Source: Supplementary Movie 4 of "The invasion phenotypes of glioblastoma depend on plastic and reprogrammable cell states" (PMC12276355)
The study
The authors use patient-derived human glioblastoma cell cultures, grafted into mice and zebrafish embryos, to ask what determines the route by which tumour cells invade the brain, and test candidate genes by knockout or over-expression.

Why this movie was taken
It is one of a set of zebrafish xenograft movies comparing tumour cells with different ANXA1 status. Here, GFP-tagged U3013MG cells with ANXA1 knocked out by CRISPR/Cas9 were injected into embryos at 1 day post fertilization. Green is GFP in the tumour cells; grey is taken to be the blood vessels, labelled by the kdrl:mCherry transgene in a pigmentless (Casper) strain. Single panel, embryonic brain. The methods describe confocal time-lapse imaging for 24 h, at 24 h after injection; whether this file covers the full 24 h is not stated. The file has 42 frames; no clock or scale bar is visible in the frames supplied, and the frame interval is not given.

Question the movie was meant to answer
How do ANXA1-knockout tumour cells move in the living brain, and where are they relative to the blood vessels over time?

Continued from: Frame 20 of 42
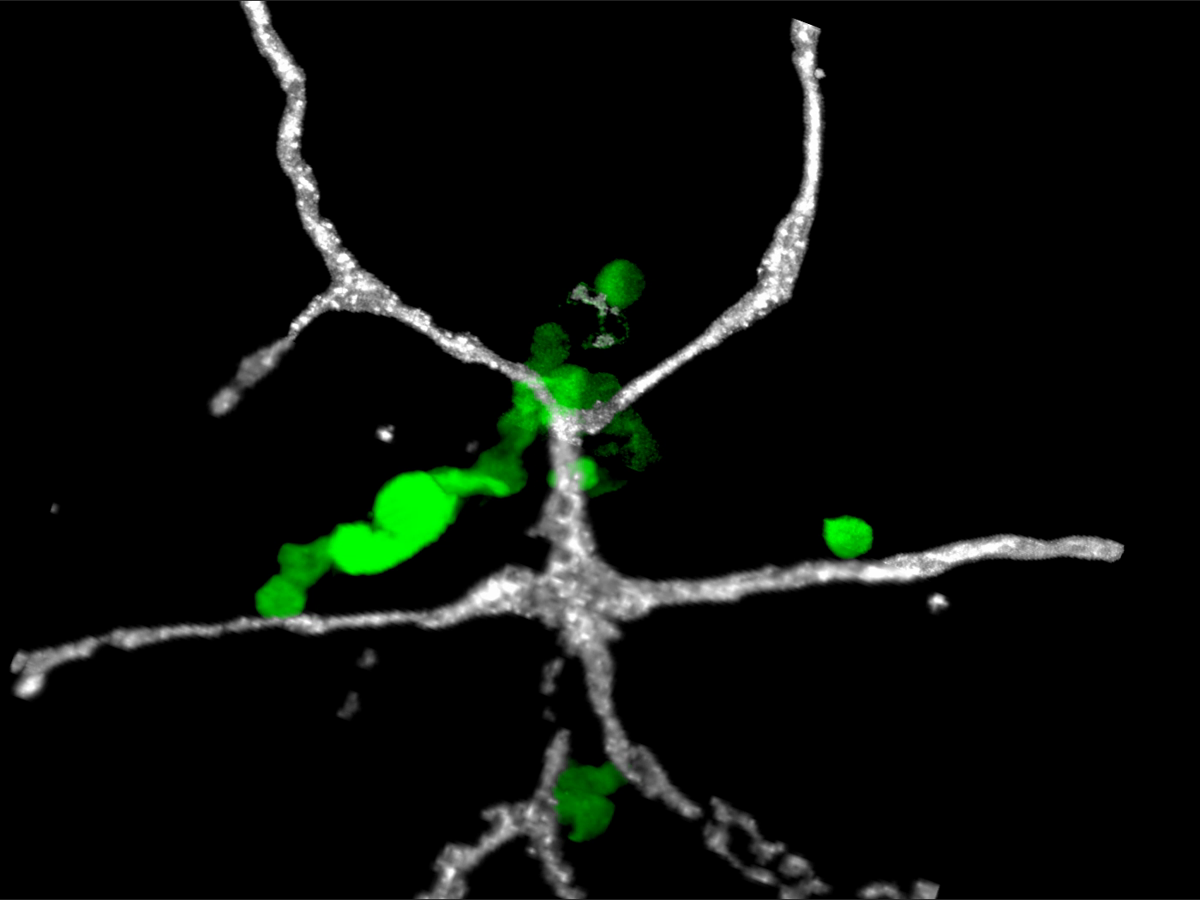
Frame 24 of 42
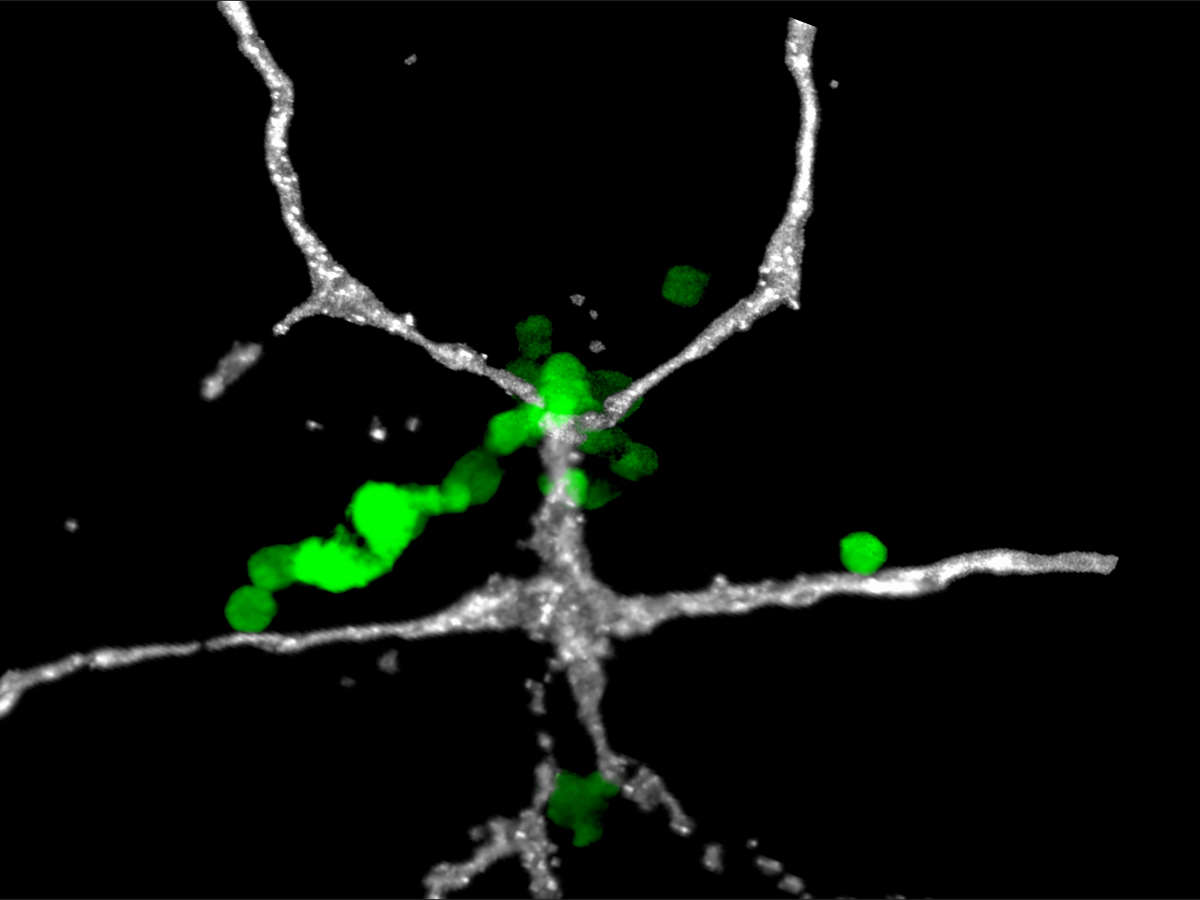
A second rounded knockout cell now travels freely while the rest stay linked or in place. The round cell beside the granular ring leaves it in the second half of the interval and crosses vessel-free tissue by about one and a half diameters, toward the wall of the nearer oblique branch, which barely shifts. It stays rounded, suggesting amoeboid-like crawling or passive displacement rather than vessel-guided elongation, and a gap of about half a cell remains. The ring's GFP drops out again and its remnants shrink, but the departing cell dims too. Since the ring's signal already flickered, depth or a detection limit explains this as well as clearance of debris does.

The chain resolves into a string of rounded cells reaching the junction, reinforcing cell–cell adhesion over spreading. Late in the interval, its two bright lobes separate along a cleft with a ragged, granular edge, perhaps from blebbing, fragmentation or breaking contacts; death is not established. The rear cell is carried away from the midline largely with its vessel and a sliver of space opens between them, so its grip there looks weak. The lone cell beyond the midline stays round beside its vessel and has not divided.

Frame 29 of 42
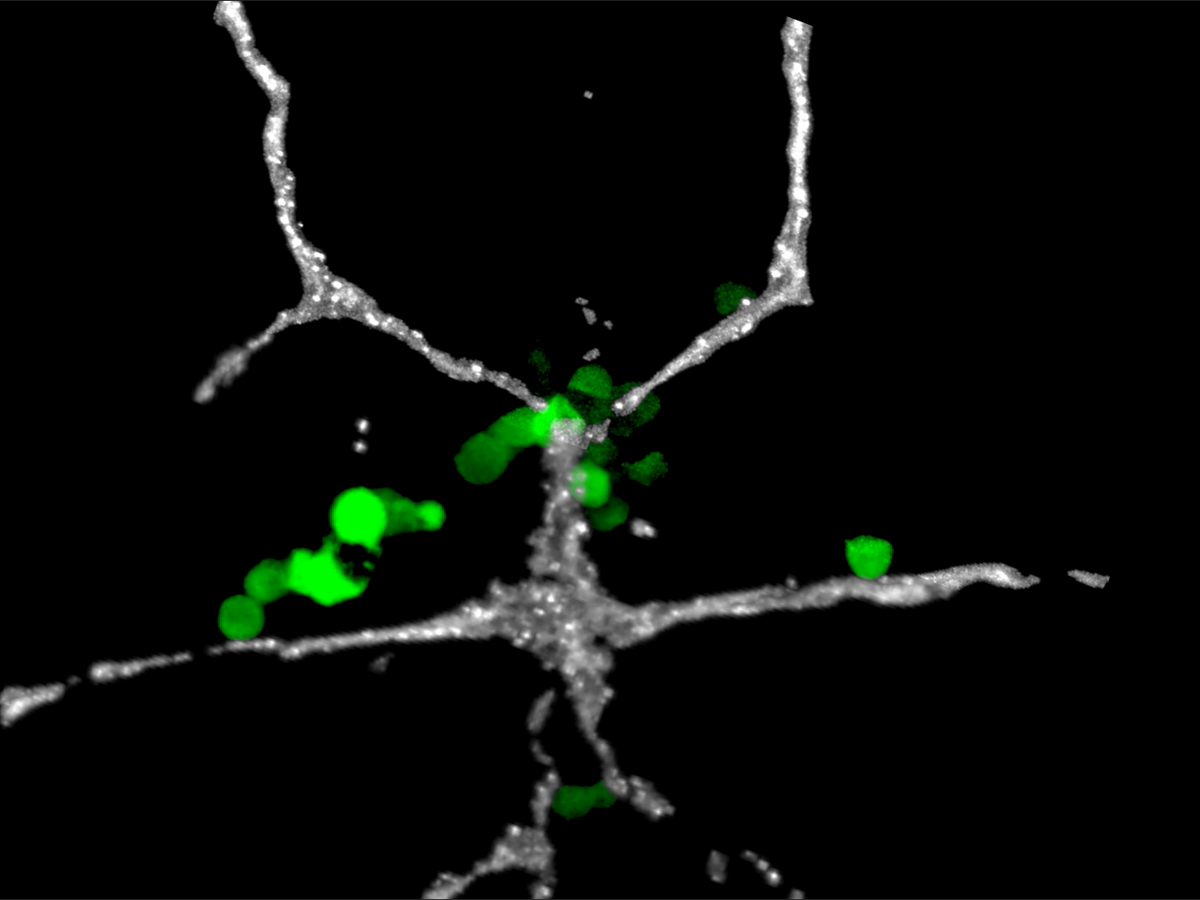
The knockout cells' chain breaks under apparent tension. The narrow process linking its bulk to the junction-side cells bends and thins, then lets go late in the interval. Its tip retracts into a round knob, while the cell on the other side draws back toward the junction group, leaving a gap nearly a cell wide. Recoil like this suggests the cells were pulling on one another, with actomyosin contraction the probable source. Behind it, one bright lobe rounds into a smooth sphere and a cavity with a ragged edge opens beside the other. Detachment or early damage could explain this, but neither death nor division is shown.

At the junction, a rounded cell comes away from the bright group and ends just ahead of it; two overlapping cells parting is likelier than division, which is not resolved.

The free cell reaches the oblique branch within the first two frames, then stops there, still rounded and dim. It met endothelium without then following it. The small midline cell shifts from straddling the trunk back to the side where it began, so it did not cross; swinging around the wall or a change of tilt would explain the round trip. The lone cell briefly becomes pointed, then domed against its vessel, without travelling.

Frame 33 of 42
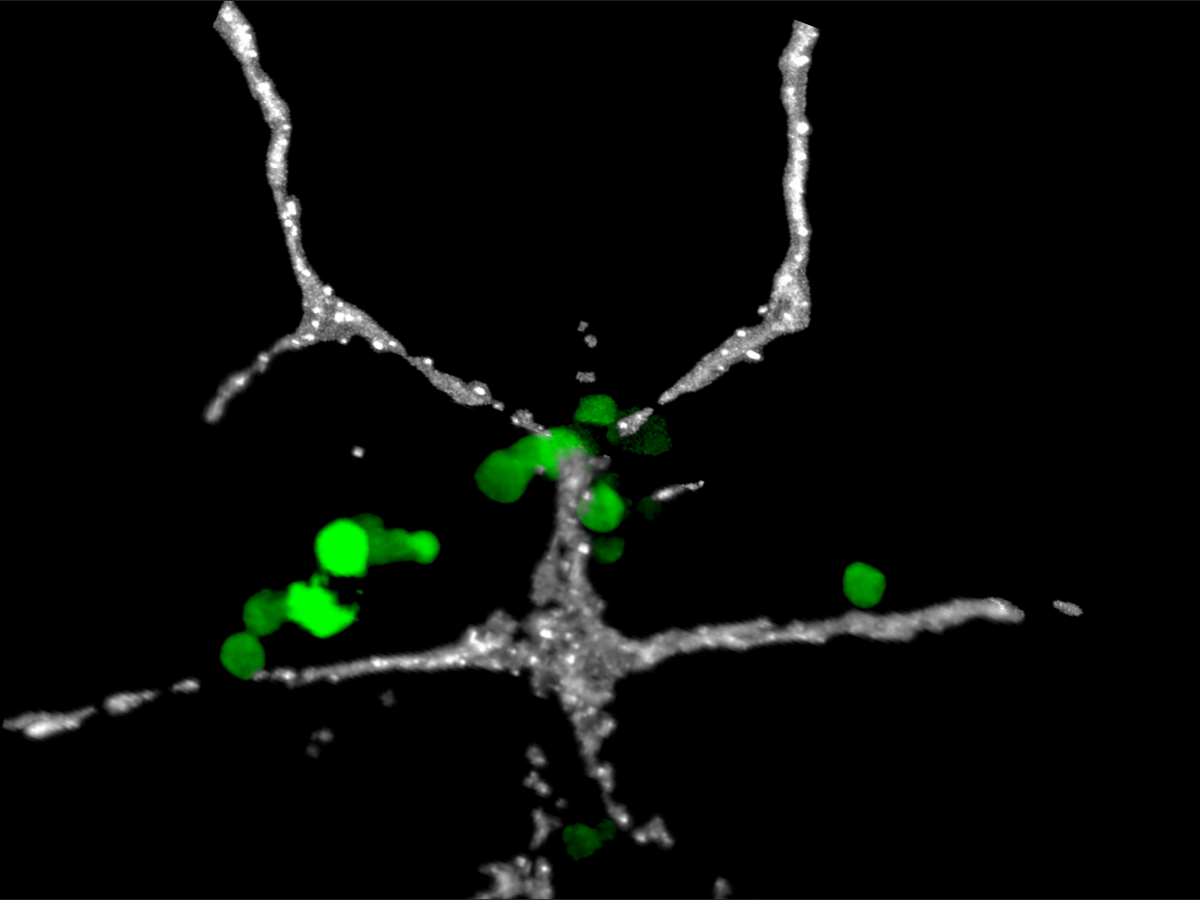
The knockout cells keep pulling apart into separate groups, with no travel along vessels. After the chain's link broke, its bulk shifts away from the midline as the cell across the break draws closer to the trunk, widening the gap to more than a cell diameter. The knob does not reach out again, so this break is lasting, unlike the earlier one.

Behind it, the ragged material beside the cavity disappears, leaving the bright sphere joined to its neighbour by thin, broken strands. Retraction fibres or membrane tethers would fit adherent cells separating, but so would the remains of a damaged cell; the sphere stays smooth and undivided.

The lone cell loses its flat base and rounds beside its vessel, again reversing its spreading. The small midline cell stays rounded at the trunk's far side. The free cell fades out at the oblique branch early in the interval; other faint cells and vessel segments fade too, so lost depth or signal is likelier than death or departure.

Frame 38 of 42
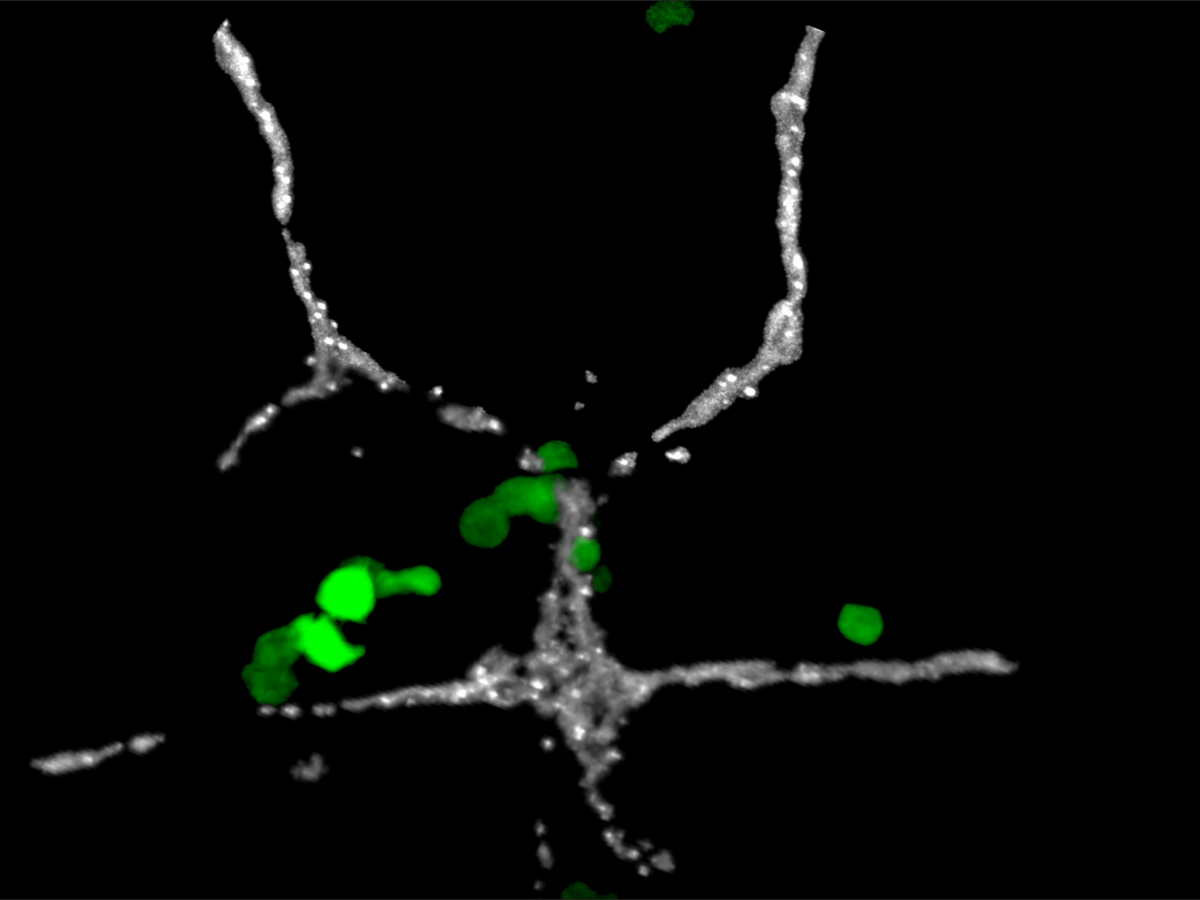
The knockout cells are regrouping with one another while still making no clear journey along a vessel. Most of their displacement is shared with the vasculature, so it is tissue drift; the same drift carries one tumour cell into the field and the group between the paired vessels out of it. Relative to the trunk, the rounded cell just ahead of the junction group shifts sideways across the midline by about one diameter, mostly in the second half, and ends against that group, still rounded.

The group leans away from the trunk toward the chain, so the gap I described as widening now narrows by roughly half a diameter. The cells have not rejoined, and the knob does not extend.

At the chain's rear, two cells draw together into one lump, consistent with cell–cell adhesion, although the vessel there also shifts. The bright sphere becomes faceted, suggesting partial respreading rather than division. The lone cell stays round as a narrow gap opens beside its vessel, suggesting weak attachment. Fading vessels and dimmer midline cells still favour lost imaging depth.

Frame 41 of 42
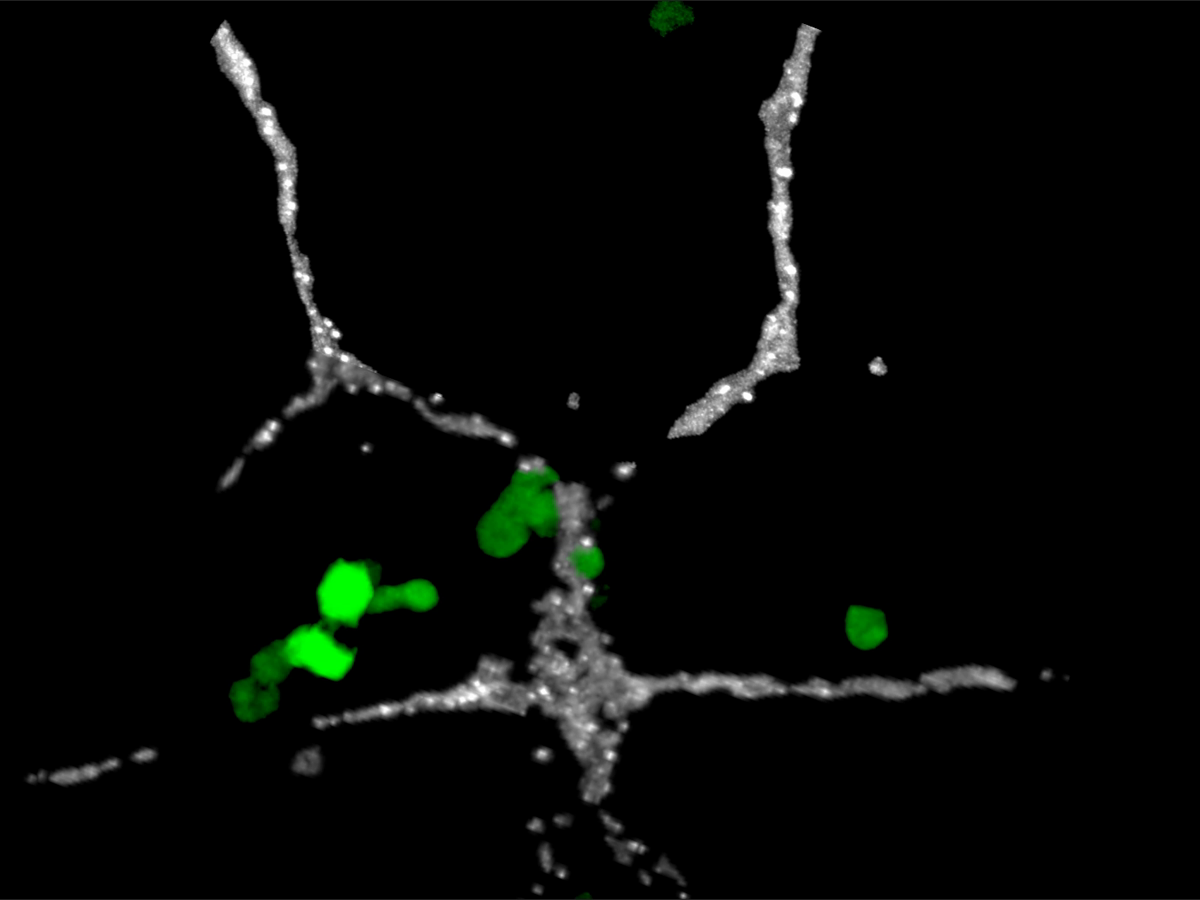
The knockout cells by the junction pull into a compact group instead of spreading along the trunk. The cell that crossed the midline keeps moving steadily, by about half a diameter, until it overlaps the group, while the outermost cell swings back toward the trunk. Cell–cell adhesion with cortical contraction would explain this, though overlap in depth could mimic contact. The gap to the chain widens again, so the lean toward it that I described earlier was temporary.

The lone cell barely moves as the transverse vessel drifts away from it, and their gap roughly doubles. A firmly attached cell should have been carried along, so it probably has little grip on that wall. At the chain's rear, the lump opens back into two joined cells; its compaction was also reversible. The small midline cell stays with the trunk.

Breaks in one oblique branch close, confirming that they were signal gaps rather than pruning.

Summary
GFP-tagged ANXA1-knockout glioblastoma cells sit within a young vascular network, where adhesion to neighbouring cells, contractility and endothelial contact could all shape their movement. They mostly remodelled in place. In frames 1–12 a solitary rounded cell crossed about three and a half diameters of vessel-free tissue, passed the granular ring and then met the junction cells (16–17). In frames 4–8 a cluster beside the transverse vessel stretched into a chain that met the midline cells. Its link narrowed to a gap by frame 17, re-formed by 20, then parted and retracted late in frames 24–29 without rejoining, which suggests adhesive, probably contractile cells pulling on one another. A second rounded cell crossed vessel-free tissue in frames 22–24, reached an oblique branch by 26, stopped and faded by 31. The lone cell beside the transverse vessel flattened in frames 10–18, rounded, and was left behind as the vessel drifted in 38–41. From 33 to 41 the junction cells compacted. Tissue drift carried the graft, and fading vessels probably reflect lost imaging depth or signal. Elapsed time is unknown, and the last frame repeats the one before.

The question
Partly answered. The knockout cells made short, mostly rounded or collective moves, and none clearly travelled along a vessel. The two longest single-cell trips crossed vessel-free tissue, one ending at tumour cells and one at endothelium. Several cells stayed near vessels throughout, so they did not avoid them: the group between the paired vessels bridged both walls in frames 1–8 and 14–31, and the small midline cell stayed by the trunk, overlapping it in 20–27 before returning to its original side. The chain's rear cell slipped about two-thirds of its width along its wall in frames 4–8, but it was linked to the moving chain and the lone cell on the opposite vessel also slipped toward the midline, so towing or tissue deformation may explain it. Projection cannot prove contact. In the companion movie of U3013MG cells without the knockout, most cells are also rounded, but one vessel-side cell flattens along a wall and remains so to the end. That fits weaker spreading here, but one embryo each cannot attribute it to the knockout.

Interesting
The chain's link bent, thinned and retracted into a knob (24–29). This could mean that tumour cells hold one another under actomyosin tension that eventually exceeds their adhesion. Confidence is moderate, since tissue strain could contribute. Laser-cutting intact links, with and without myosin inhibition, would test it, alongside cadherin imaging.

The lone cell flattened against its vessel and then rounded (10–20). Short-lived adhesions that fail to mature would explain this. Confidence is low to moderate, from one cell. A focal-adhesion reporter, a membrane marker and three-dimensional distance measurements in knockout, rescued and unedited cells would test it.

A granular ring carried both GFP and vessel-channel signal; its GFP flickered (absent at 18–19, back at 20–21) before going from view at 22. A host phagocyte holding tumour debris, or an autofluorescent dying tumour cell, would fit. Zebrafish microglia were reported not to engulf two other human glioblastoma lines [PMC5124743], so engulfment of living cells cannot be assumed. Confidence is low, because the signal sat near its detection limit. A spectrally separate macrophage/microglia reporter with a death marker would distinguish them.

